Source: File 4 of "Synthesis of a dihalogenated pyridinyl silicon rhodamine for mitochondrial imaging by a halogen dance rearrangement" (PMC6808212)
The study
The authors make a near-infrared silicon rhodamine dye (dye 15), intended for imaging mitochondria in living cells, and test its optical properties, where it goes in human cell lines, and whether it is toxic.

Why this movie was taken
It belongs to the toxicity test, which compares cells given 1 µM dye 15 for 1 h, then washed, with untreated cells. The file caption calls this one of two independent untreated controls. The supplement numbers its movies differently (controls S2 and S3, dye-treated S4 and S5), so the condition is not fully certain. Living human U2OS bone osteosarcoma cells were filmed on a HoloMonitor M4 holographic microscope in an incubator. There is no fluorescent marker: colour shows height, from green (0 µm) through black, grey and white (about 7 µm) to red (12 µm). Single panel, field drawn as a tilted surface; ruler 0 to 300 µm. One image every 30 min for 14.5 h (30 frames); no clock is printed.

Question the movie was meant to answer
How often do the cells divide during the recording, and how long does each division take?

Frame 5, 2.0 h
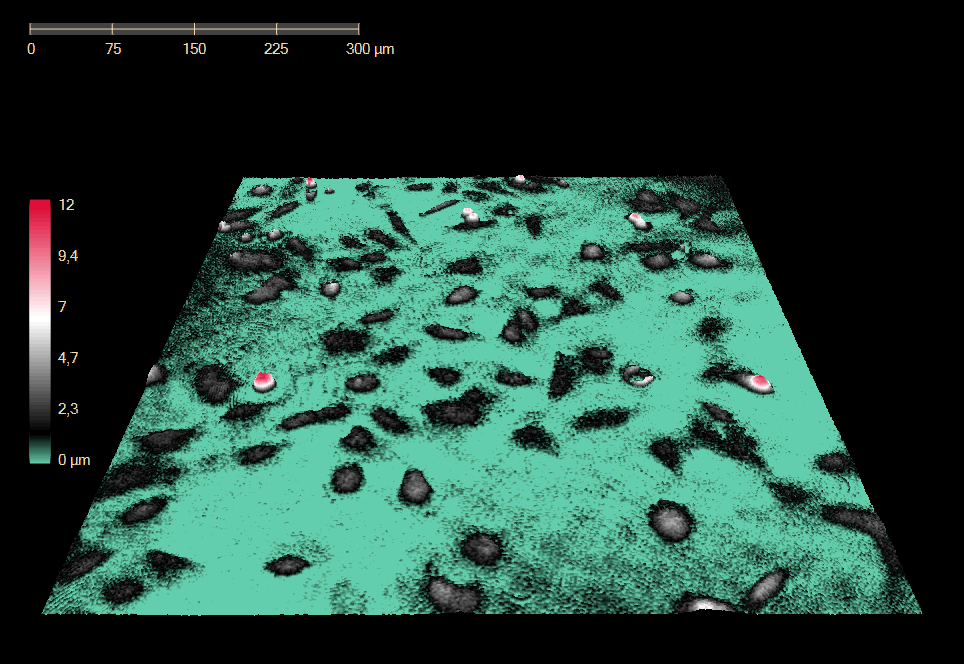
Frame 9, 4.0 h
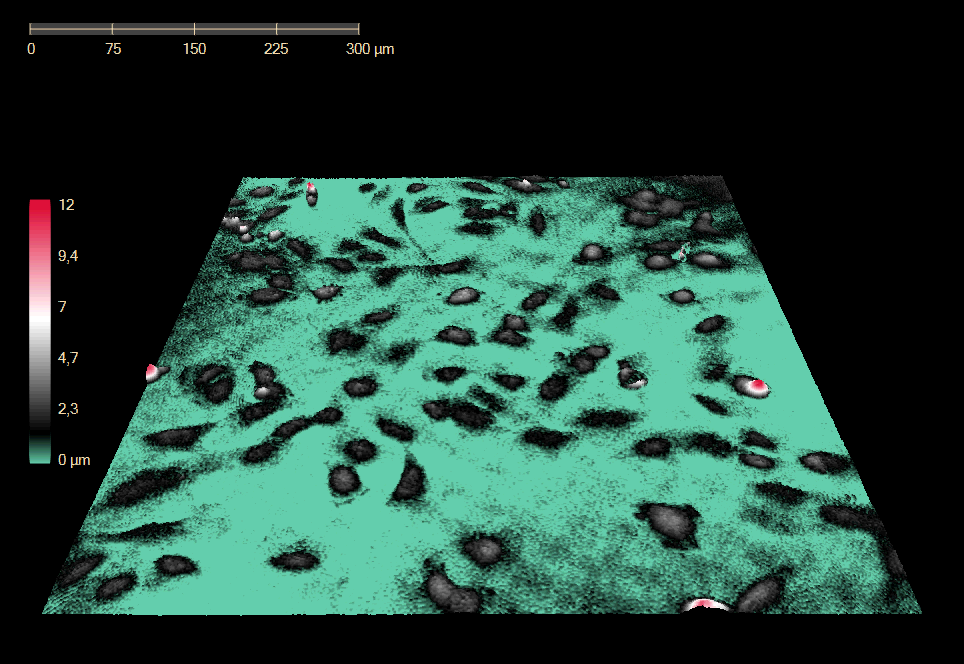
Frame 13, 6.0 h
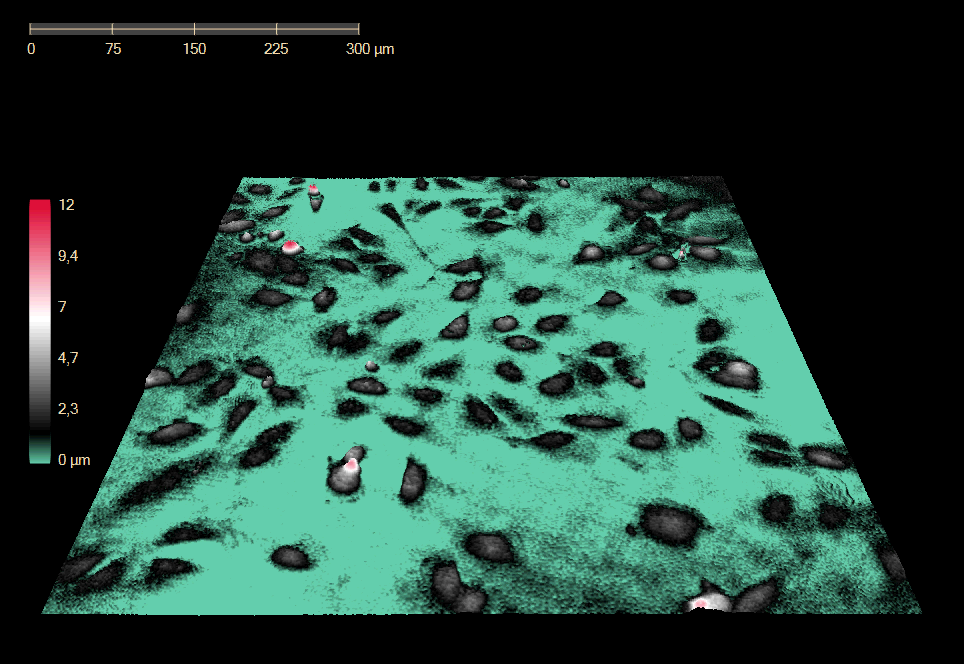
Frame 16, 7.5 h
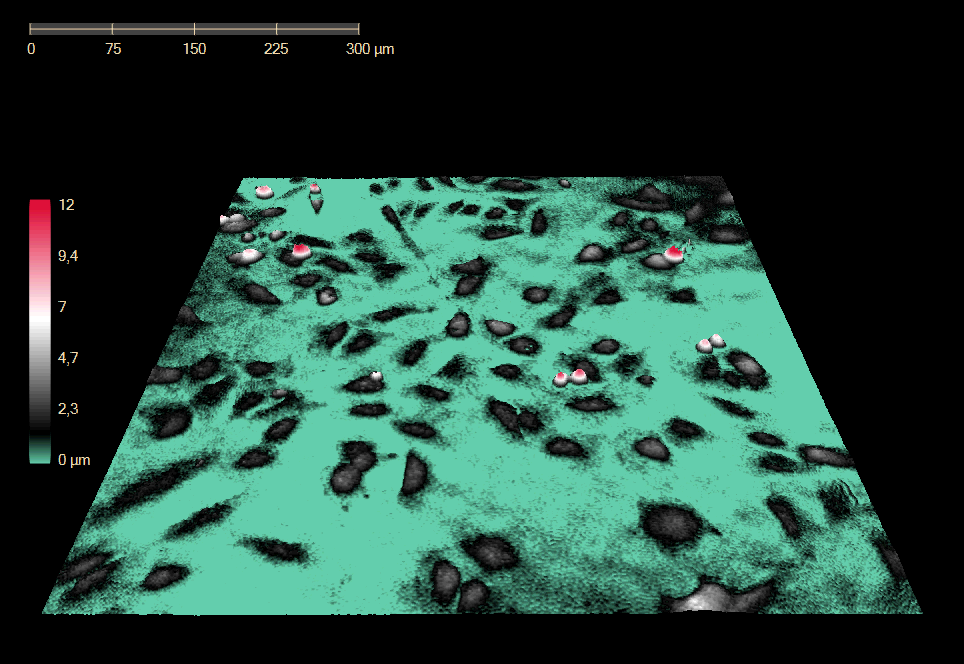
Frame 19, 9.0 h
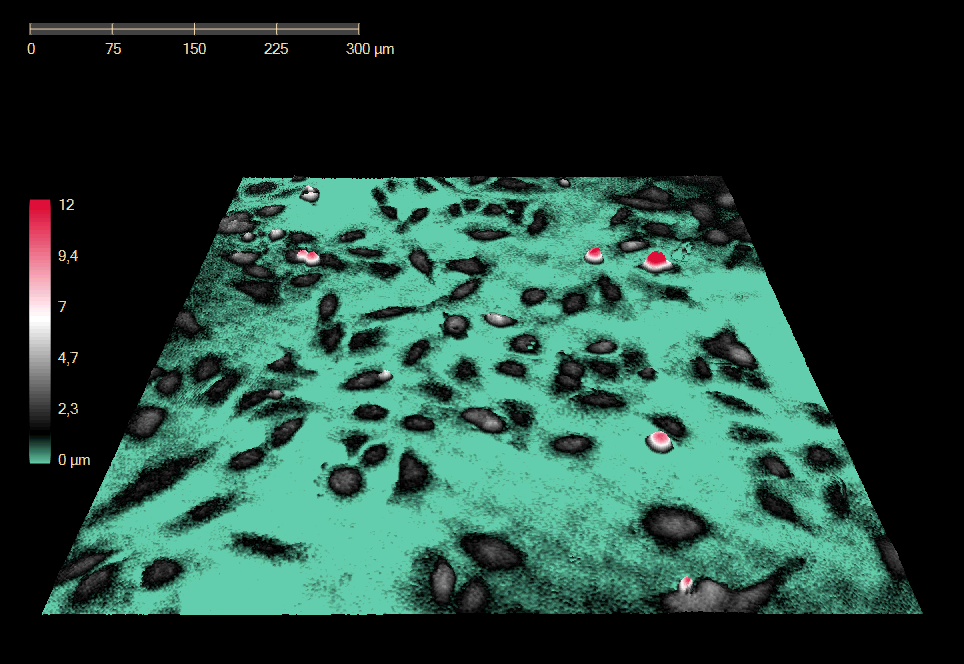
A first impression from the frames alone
Mitotic entry is sparse early and then becomes frequent, so the division rate is probably not constant. Seen: three interior cells round at 1.5-2.0 h. From 2.5 to 5.0 h the only new roundings I can find are two edge-cut cells, at the left and front borders. From 5.5 h onward new domes appear in almost every frame, with several at once near 7, 8.5-10, 11.5-12 and 13.5 h. The film average of about two divisions per hour therefore hides a lull. The rise in cell number is too small to explain it. Established: cells in G2 can pause before mitosis after cooling, washing, medium change or other stress, then enter as a loose wave. Inference: handling before filming may have delayed G2 cells, or they may be partly synchronised from seeding. Chance is a real alternative: at two per hour, two or fewer entries in 3 h is about a 6% event, and this window was chosen after looking. If real, a dye effect should be judged hour by hour and not from a 14.5 h total.

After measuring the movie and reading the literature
Cells divide more often late in the films
In four of four films of human bone cancer cells, two listed as dye-treated and two as untreated, division was most frequent in the last four to five hours, about twice the earlier rate, while the quiet spell the first reader saw in one film is no more than chance would give; the cause was not tested.

The tests that would settle the cause (mock wash against no wash, equilibration before filming, longer films) cannot be run on these data, so the cause stays inferred.

Dividing cells round up into tall domes, so a new dome marks entry into mitosis. I detected domes by colour and height, tracked them and looked at each.

In this film 37 cells round up: 3 by 2 h, 3 at 2.5-5 h, 12 at 5.5-9.5 h and 19 at 10-14.5 h. The first reader's description is nearly right. Two of the three cells in the quiet window are cut by the edge; the third, near the right border, was missed, and is a probable division. Enlarged views showed no other interior dome.

The lull is not special. With a constant per-cell rate, so quiet a stretch appears in 47% of simulated films, or 15% with interior cells only. The other three films are not quiet then: 18 of 120 entries, against 3 of 37 here (P = 0.41). Nor is a step near 5 h shown: 30 entries before it and 39 in the next 4.5 h, in nearly equal cell-hours (P about 0.16, hand arithmetic).

What repeats is a late rise. In 4 of 4 films the last window has the highest rate. Pooled entries per 100 cell-hours are 1.23, 1.84, 2.10 and 3.74 (157 entries, slope P = 2e-5), with growth in cell number divided out. The first 5 h are slower than the rest in all four films, but significant alone only in this one (P = 0.042). Only one film rises through every window. Since the late rise is in films listed as control and as dye-treated, a dye effect is unlikely. There is no clumping and no overshoot, so a G2 pause with a released wave is not supported.

All wells, controls included, were seeded the day before, given new medium, washed three times and filmed at once. A growth lag after seeding or recovery from washing would fit; a rise mainly after 10 h seems late for a brief stress.

The paper gives whole-film totals only. Its Fig. S8a, over 11 and 8 wells, steepens slightly at the end in both groups, but the control curve is as steep in the first 2.5 h as after 10 h, which speaks against a general early deficit. Delayed division after replating is known in stem cells (PMC4110749).

Verdict: the rate is not constant, but the lull is ordinary chance and the late rise is modest and unexplained.

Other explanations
1. Chance only. Explains the lull (scan P = 0.15-0.47; about 75% likely) and a step at 5 h (P = 0.12 here, about 0.16 pooled). Poor for the late rise (slope P = 2e-5; about 10%).
2. More cells, same per-cell rate. The count rises 1.3- to 1.5-fold, but the rise survives division by cell number or by the Fig. S8a curve (30 early, 48.3 expected, P = 0.0007). Not sufficient.
3. G2 pause then a released wave. Predicts a trough and then an overshoot. Instead the last window is the highest in 4 of 4 films and dispersion around the fitted ramp is 1.14. For it: the Fig. S8a control slope dips at 2.5-5 h (1.6% per h, against 3.0 before and 2.3 after); but dye wells rise there (2.5, against 1.3 before). Under 10%.
4. Partial synchrony or growth lag from seeding. Fits a late rise in all films; about 30%; untested.
5. Recovery from washing, cooling or medium change. Fits the direction, but a rise mainly after 10 h is late for a brief stress; about 20%; untested.
6. Dye effect. Rise seen in both listed conditions; under 5%, though file labels are inconsistent.
7. Detection bias. One near-edge event was missed by the reader, but early domes are found in all films. Short divisions can be missed at 30 min sampling, equally at all times; about 5%.

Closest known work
PMC6808212 (source; opened): same experiment; the count curve is plotted, from which a slightly rising rate can be read; entry rate by hour is not given.
PMC4110749 (opened), nearest outside paper: human embryonic stem cells after replating take a median 8-16 h to first division, and the authors invoke recovery from harvesting and reseeding. Same: division is delayed after handling. Differs: stem cells, filmed from plating, with heavy death.
PMC12738901 (abstract only): mitotic timing as a readout of light stress.
PMC10620154 (abstract only): strong light prolongs mitosis; duration, not entry.
PMC5007458 (abstract only): late-G2 response to DNA damage, not to washing.
Eight title-and-abstract searches found no U2OS entry rate by hour after a wash. Left as new: only the size of the late rise in these four films.

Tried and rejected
Red-pixel area as a proxy for mitoses: long-lived domes, debris and edge cells dominate. Raw detections included a ring-shaped debris cell, static objects and a one-frame flash; removed after viewing crops. A special lull at 2.5-5 h: rejected by the scan test and by the other films. A step at 5 h: not supported (hand arithmetic). Synchronous waves: no excess dispersion. Cell-number growth as sole cause: rejected. A smooth rise in every film, claimed in my first draft: withdrawn, since only 1 of 4 films rises in all windows. Tests that cannot be run here: mock wash against no wash, equilibration before filming, and films longer than 14.5 h.

